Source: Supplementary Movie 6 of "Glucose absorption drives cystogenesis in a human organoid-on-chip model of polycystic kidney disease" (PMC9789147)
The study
The authors grow human kidney organoids from gene-edited pluripotent stem cells lacking a polycystic kidney disease (PKD) gene, place them in microfluidic channels, and test how fluid flow, media volume and solutes affect the organoids and their cysts.

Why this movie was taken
It is the no-flow counterpart of a movie made under flow. A PKD2-/- organoid (WTC11 human iPS cell line) sits in a channel joined by wide tubing to an open reservoir holding 25 mL of medium with 36.5 µM 2-NBD-glucose, a green fluorescent glucose analogue. There is no pumping; the analogue can reach the channel only by diffusion ("Diffusive static"). Left panel: phase contrast. Right panel: the same field in the GFP channel, where green reports 2-NBD-glucose, in the medium as well as in the tissue. Widefield live imaging, one frame every 5 min; the printed clock runs from 00:00 to 05:00 h. Scale bar 200 µm. PKD organoids can have cystic and non-cystic parts; no label in the frames says which is which.

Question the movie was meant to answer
Without flow, how does the green signal change over time in the different parts of the organoid and in the surrounding medium, and does the size or shape of the organoid change?

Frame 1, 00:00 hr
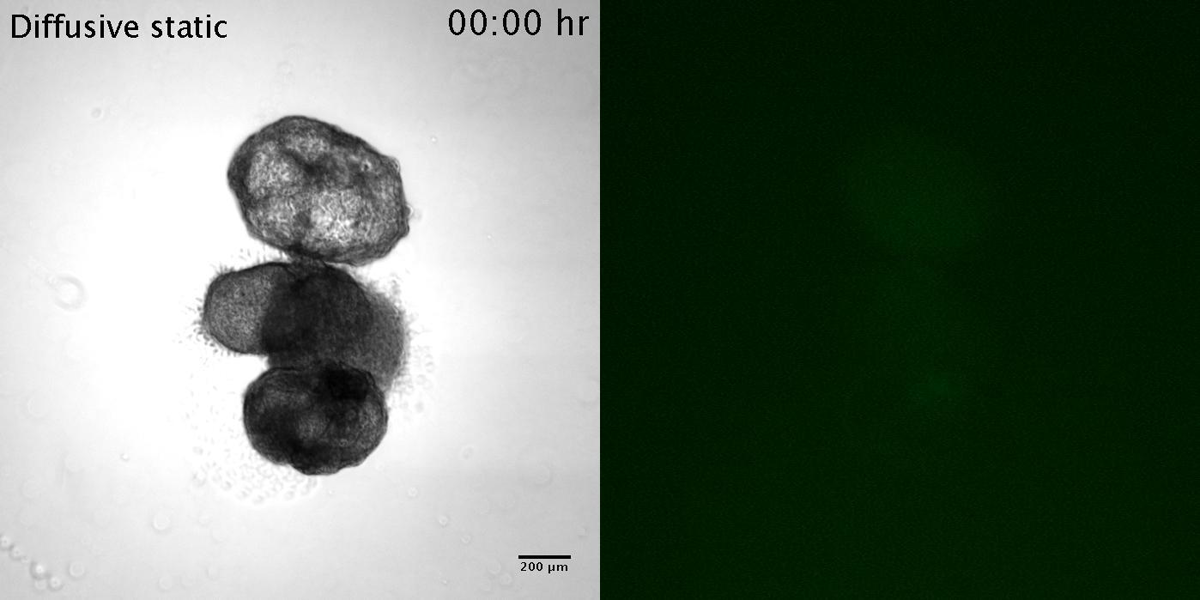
The organoid is a cluster of kidney epithelium grown from stem cells lacking PKD2, the gene for polycystin-2, a cation channel found in primary cilia and the ER. Without it, tubule epithelium tends to balloon into fluid-filled cysts. The upper lobe, translucent with a sharp, thin rim, is probably cystic. The middle is dense, thick tissue with paler lobes at its sides, and the lower lobe is mixed. Fine projections or loosely attached cells fringe the middle lobes, probably outgrowth onto the substrate.

Kidney tubule cells normally reclaim glucose through SGLT and GLUT transporters, and water can follow the absorbed solute. 2-NBD-glucose is carried mainly by GLUTs in many cells and can be phosphorylated and retained, so its signal can report uptake, although tracer merely sitting in a lumen would also glow. Here its delivery depends on diffusion: a small molecule needs roughly minutes to tens of minutes to cross a millimetre, but about a day to cross a centimetre.

At the start, little tracer appears to have reached the organoid: the medium is nearly dark. The faint glow in the upper lobe and the small brighter patch in the lower lobe barely exceed it, and may be autofluorescence or slight early uptake. This is the baseline for both signal and size.

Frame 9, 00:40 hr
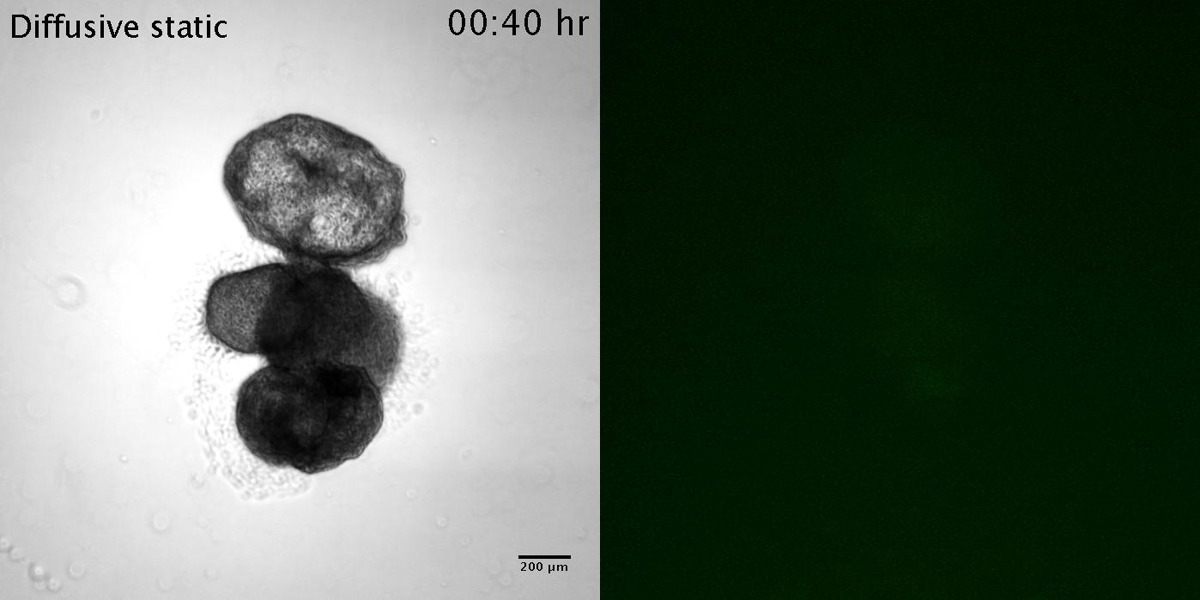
The organoid is still waiting for tracer: after 40 minutes without flow, the medium is no brighter, so little 2-NBD-glucose has diffused in from the reservoir. With centimetres of tubing in the way, that delay is expected.

The tissue shows no net uptake either. The faint glow in the upper lobe and the patch in the lower lobe have dimmed slightly instead of building up, which weakens the earlier idea of early uptake. Cell autofluorescence, such as that of flavins, fits better; the medium dims a little too, so bleaching or a field-wide drop in light can explain the fading.

The organoid is not quite still. The lower lobe shifts some 20 µm toward the side where loose cells spread beneath it and widens by about 10 to 15 µm, while the upper lobe's outline grows by about 3%. Settling, tilting or the pull of attached cells could do this, so it is only a hint of expansion, and it precedes any tracer. The lower lobe also looks darker. The loose cells around the middle and lower lobes are clearer, but a focus or brightness change could explain that, so I would not call it new outgrowth.

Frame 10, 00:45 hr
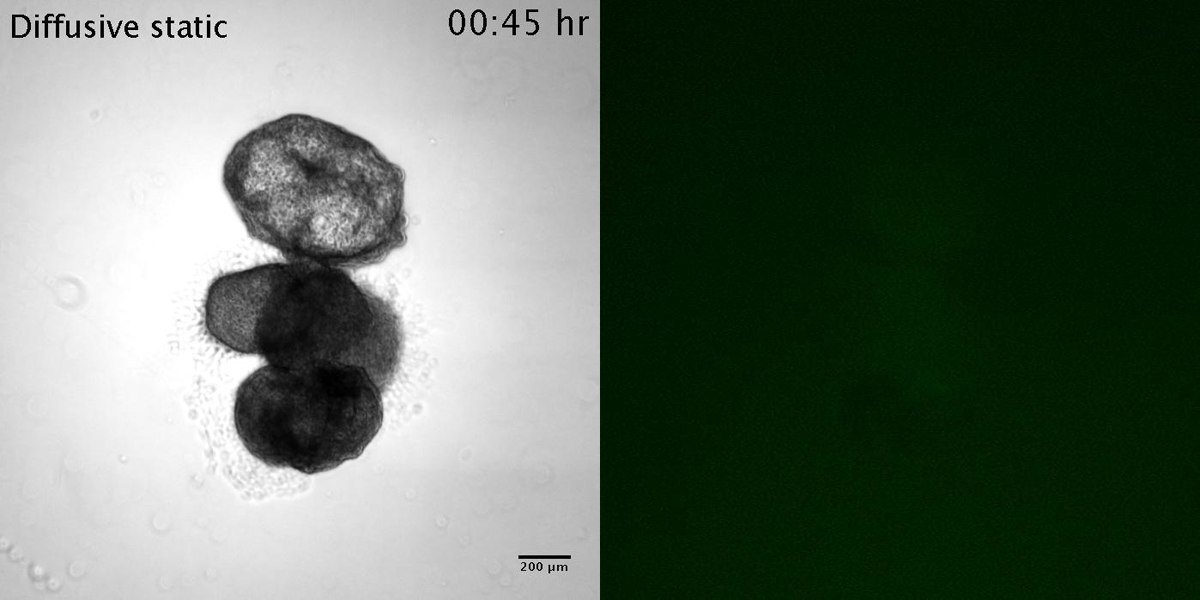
The first tracer is probably now reaching the organoid. The medium has brightened slightly around it. The rise is larger on the side of the lower lobe, but the field was already brighter there before any tracer, so uneven illumination could explain this and a gradient is not shown. Part of the lower lobe now stands out as a darker shape against that medium, as expected if tissue displaces tracer-containing fluid and has not yet filled with it. A camera offset alone would not easily produce that shape, but the rise is barely above noise and later frames must confirm it. If it is real, so quick a change over five minutes hints that slight fluid drift may be helping diffusion.

The dense middle tissue and its junction with the lower lobe glow a little more, but tracer in the overlying medium could explain this, so uptake is not shown. The lobes keep their size and shape, so the probable cyst shows no detectable volume response.

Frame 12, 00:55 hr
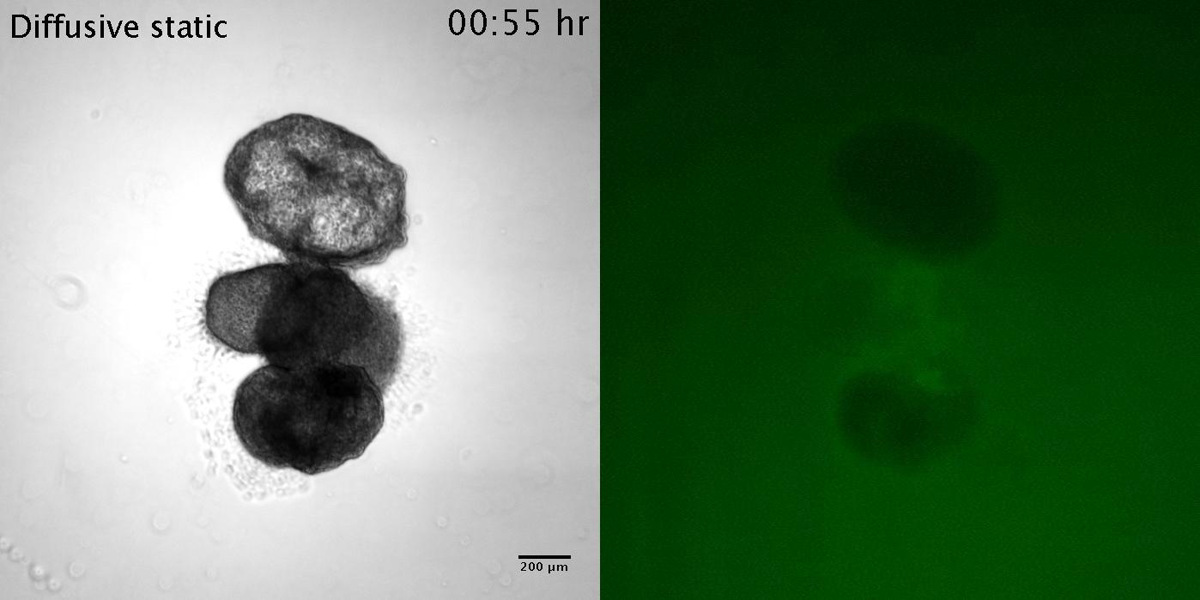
2-NBD-glucose has now clearly reached the organoid, confirming the tentative arrival at 00:45. At 00:50 the rise is proportionally weaker beyond the upper lobe, so the front probably comes from the lower-lobe side, but by 00:55 it has largely caught up. The remaining difference need not be a gradient, because the empty field was already brighter on that side. Covering most of this roughly 2 mm field within ten minutes is quick for diffusion alone, so slow drift or density-driven mixing in the unpumped channel probably contributes.

The tissue parts now differ. The lower lobe, then the upper one, become dark silhouettes, so their interiors hold less tracer than the medium. For the translucent upper lobe, light absorption is a weak explanation; a closed epithelium limiting entry into its lumen fits better, though there has been little time for tracer to cross.

The dense middle tissue and bright spots at its junction with the lower lobe instead outshine the adjacent medium. The middle's excess has grown, so overlying tracer alone no longer explains it; early cellular uptake is likely, although binding or tracer trapped in crevices remains possible.

The lower lobe continues the slight widening that began before tracer came, by roughly 10 µm, and the other lobes keep their outlines, so tracer arrival brings no distinct swelling.

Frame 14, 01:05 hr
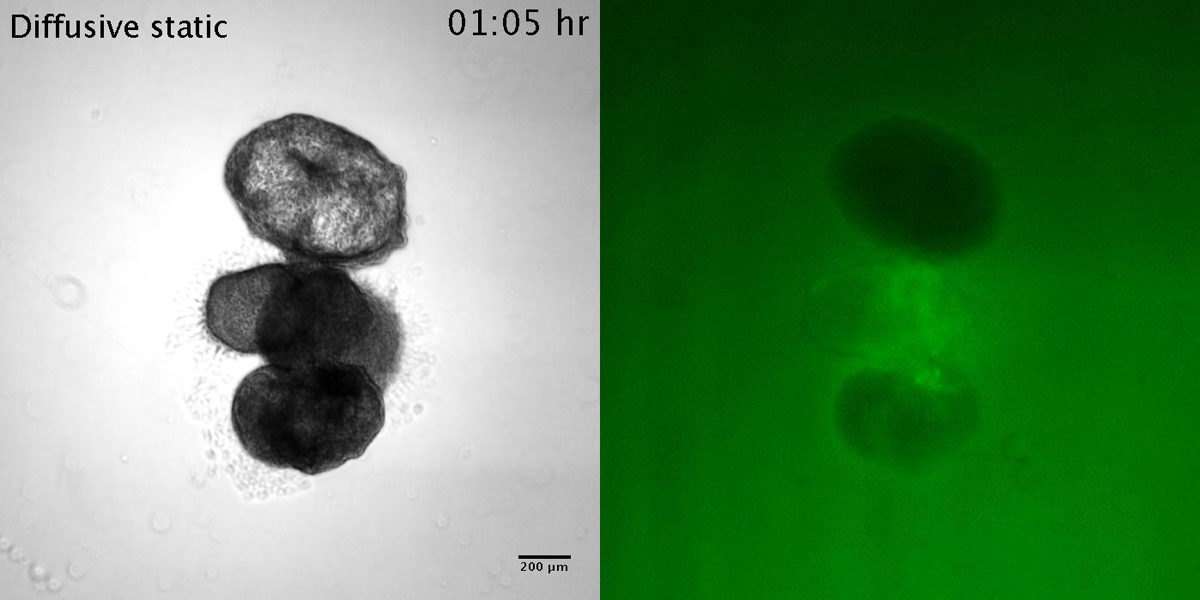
The organoid's compartments are now separating by how they handle 2-NBD-glucose, as the medium keeps brightening at both steps. It rises in nearly the same proportion beyond both ends of the organoid, so the brighter lower-lobe side reflects uneven illumination more than a standing gradient, and all lobes probably meet similar fluid. The upper lobe remains an evenly dark silhouette, and the slight glow over it could come from fluid above and below. Free diffusion across a body this size should take only a minute or so, so ten minutes of exclusion strengthens the case for a tight epithelium around a lumen, and makes the short exposure noted earlier a weaker explanation.

The dense middle tissue gains tracer and still exceeds the medium beside it, with brighter strands and granular spots at the lower junction. This favours uptake, probably through GLUTs, though binding or trapping in folds is not excluded. Its paler side lobe now shows a faint bright rim around a darker interior, perhaps a smaller cyst with tracer in or on its wall. The lower lobe is patchily dark, suggesting mixed tissue.

No lobe changes size or shape by more than a few micrometres.

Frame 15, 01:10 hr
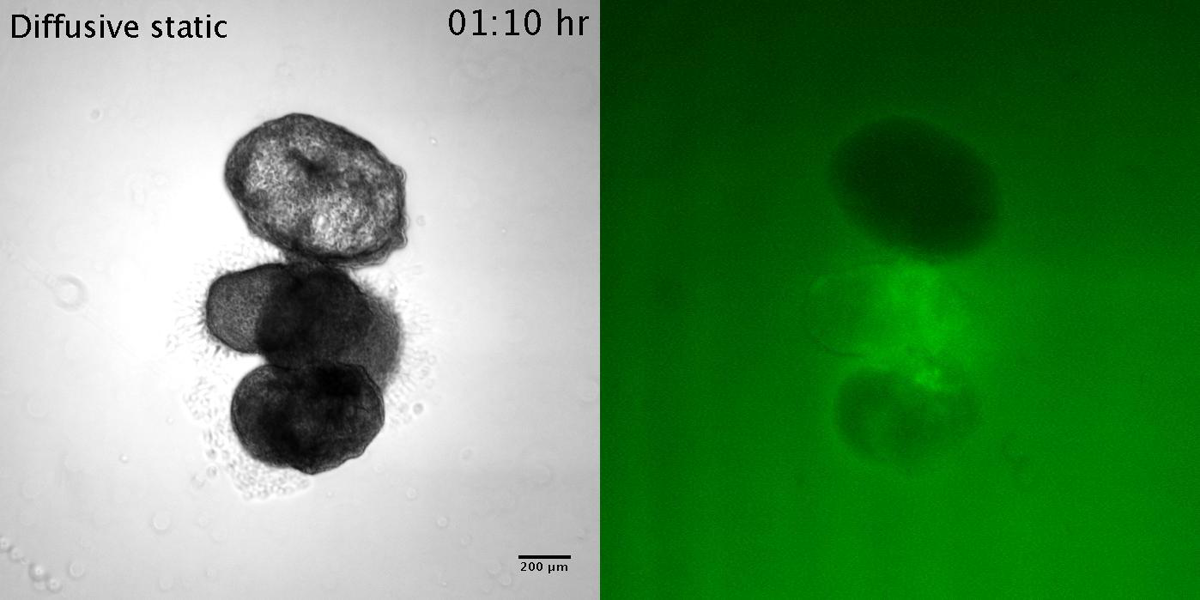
The dense middle tissue keeps accumulating 2-NBD-glucose, while the probable cysts still hold it out. The medium rises by only about a tenth over these five minutes, in proportion across the field. The middle tissue gains two to three times as much signal as the fluid beside it, and the granular spots at the lower junction persist in the same places. This supports uptake, probably GLUT-mediated, but tracer bound or caught in folds would look similar.

The middle tissue is among the most opaque in phase contrast yet glows, so opacity alone is a poor explanation for the dark lower lobe, which probably contains poorly filled lumens or tissue that takes up less. The upper lobe remains dark, at about a third of the medium around it, with no clear sign of tracer crossing its wall into the lumen. The pale side lobe's thin bright rim persists, and the lobe as a whole is just passing the medium's level, consistent with a small cyst whose wall carries tracer.

The lobes keep their outlines, so there is no measurable volume response after about 25 minutes of exposure.

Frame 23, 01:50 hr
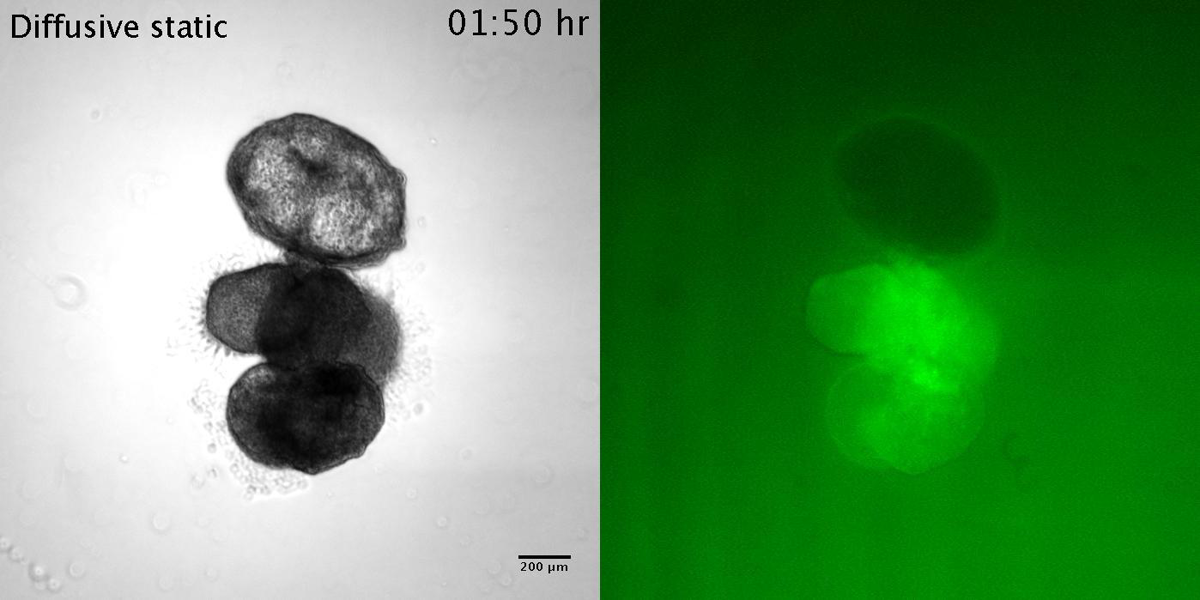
The organoid is now concentrating 2-NBD-glucose rather than just filling with it. The medium stays nearly level, yet the dense middle tissue brightens steadily, from about one and a half to twice the local medium. Passive filling should stop near the medium's level, so transport, probably through GLUTs, followed by phosphorylation and trapping is the better explanation, though binding could contribute.

Uptake then becomes visible in parts that began dark. The paler side lobe fills behind its bright rim and exceeds the medium, while the lower lobe matches it around 01:15 to 01:20, then outshines it and shows a thin bright edge. My earlier suggestion that these lobes exclude tracer therefore described only a delay. Widefield imaging cannot separate loaded walls from tracer delivered into a lumen.

The upper lobe lags, but its silhouette fades from the start of this interval, from about a third to about two thirds of the surrounding medium. A faint bright line also begins to trace its wall on the side away from the middle tissue by about 01:40. Slow entry, or weak wall uptake around a large lumen, fits both.

The lower lobe widens by another 15 µm or so toward the loose cells on the side-lobe flank, where that attached sheet thins and breaks into clumps. Slow cyst expansion, or pull from the contracting sheet, could explain it; the upper lobe does not swell.

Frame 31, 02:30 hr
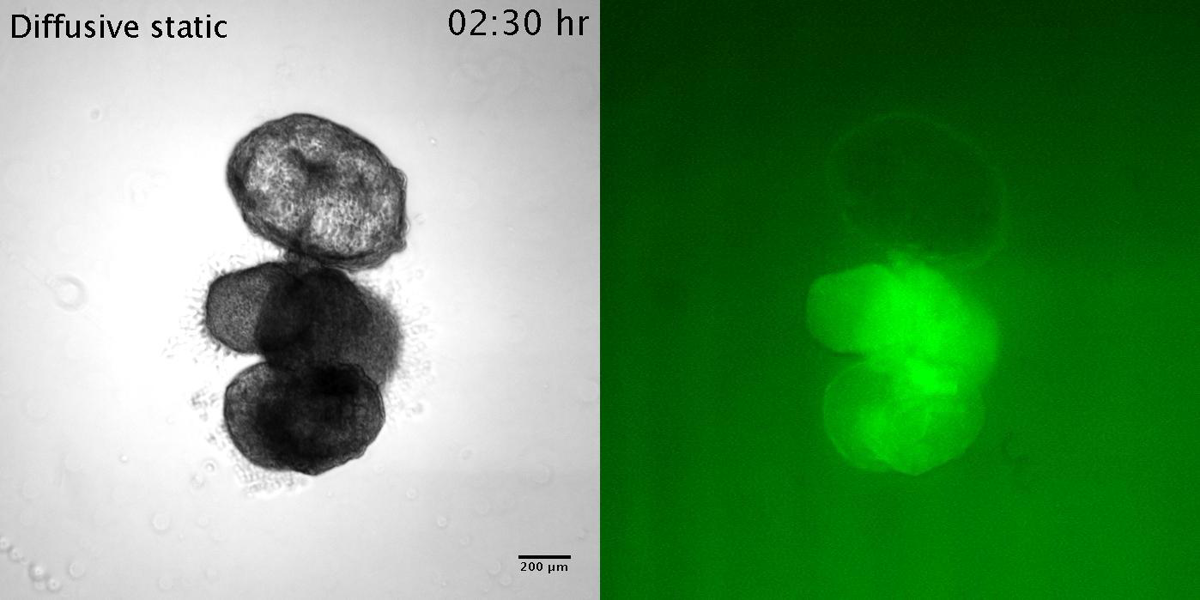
The upper lobe now reveals its wall: the cyst epithelium is probably taking up 2-NBD-glucose while its lumen stays comparatively poor in it. The faint bright rim that appeared first on the side away from the middle tissue strengthens, extends along the flank by about 02:05, and follows most of the phase-contrast outline by 02:30. The interior remains darker than the rim, but it keeps brightening while the medium does not, so its contrast with the medium nearly disappears, and faint spots appear over it. That may mean loaded cells in the walls above and below, slow leakage into the lumen, or stray light from the bright middle tissue; widefield imaging cannot separate them. This supports weak, late wall uptake around a large lumen, though binding to the wall remains possible.

The middle tissue, its side lobe and the lower lobe keep accumulating tracer while the medium stays level or dips slightly, which again favours uptake and trapping over passive filling. The lower lobe brightens unevenly, as expected of mixed tissue.

The upper lobe's outline enlarges by only about 1%. The lower lobe's outer edge moves out by only some ten micrometres, too little to separate swelling from settling.

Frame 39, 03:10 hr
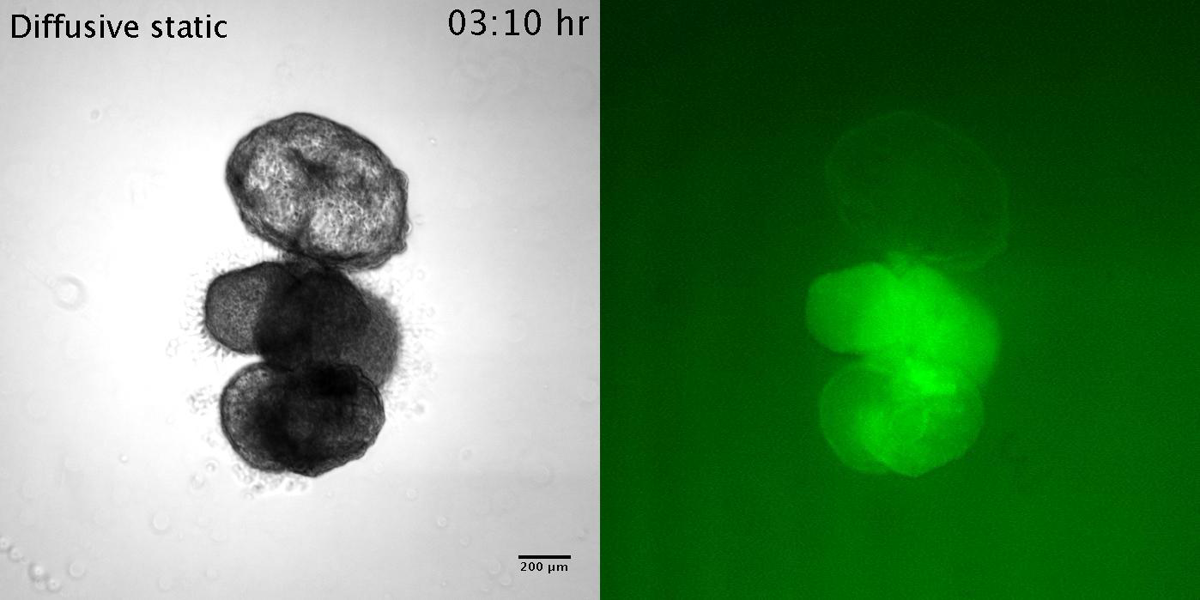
The organoid is now holding 2-NBD-glucose while the fluid around it loses some. The medium dims by about a quarter across the field, and the dense middle tissue dims by about the same absolute amount, as expected from the fluid above and below it. Its excess over the medium therefore stays nearly constant, and the side lobe's grows slightly. Tracer merely filling the tissue should begin to leave with the falling bath, so this supports phosphorylation and trapping after uptake, although tight binding, slow efflux or continued uptake balancing loss could also maintain it. The medium shows no obvious depletion zone beside the tissue. Probably the earlier front is spreading along the unpumped channel, with uptake or bleaching contributing.

The upper cyst keeps its faint wall signal, while its interior matches the medium by about 02:45 and is some 15% brighter by 03:10. The interior hardly changes; the medium falls past it. The lobe therefore also retains tracer, but loaded wall cells seen face-on could hold it, so lumen filling is not shown.

The lower lobe's outer side bulges by roughly another 15 µm and looks clearer in phase contrast, and the upper cyst's outline enlarges by about 2%. Both changes make slight cyst expansion more plausible than before, though tilting or spreading remains possible; the middle barely changes size.

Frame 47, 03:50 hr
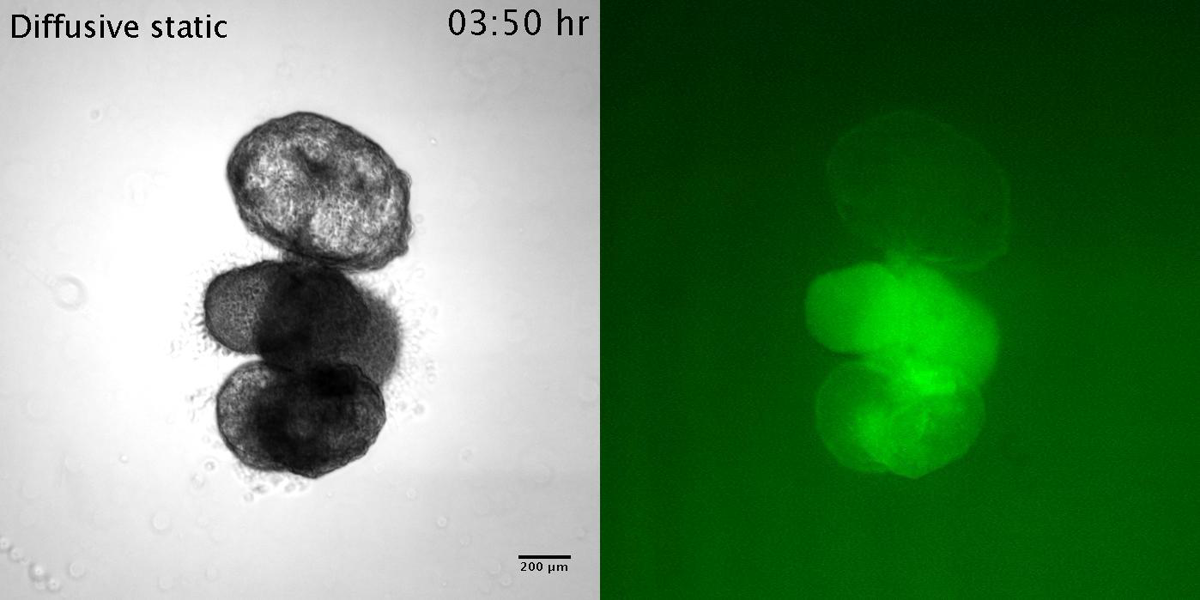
The organoid keeps its 2-NBD-glucose load while the bath continues to fade. The dense middle tissue and side lobe lose only about 5% as the medium dims by about 12% over 40 minutes, so their contrast sharpens through retention more than through obvious new uptake. This extends the case for phosphorylation and trapping, with tight binding or slow efflux still possible.

The lower lobe behaves as two tissues: its dense core and junction stay bright, while its translucent outer side dims roughly with the medium. That side is probably a thin wall around a lumen, with much of its signal coming from fluid above, below or inside it.

The upper cyst now stands a quarter or so brighter than the fluid around it, with its wall still traceable. Loaded wall cells seen face-on could explain this, so lumen filling is not shown.

The lower lobe's outer side creeps out by another 10 to 15 µm and stays translucent, and the upper cyst's outline again enlarges by nearly 2%, moving outward mainly on its free sides. Two lobes growing together modestly favours slow cyst expansion, though spreading or tilting remains possible. The middle lobes keep their size.

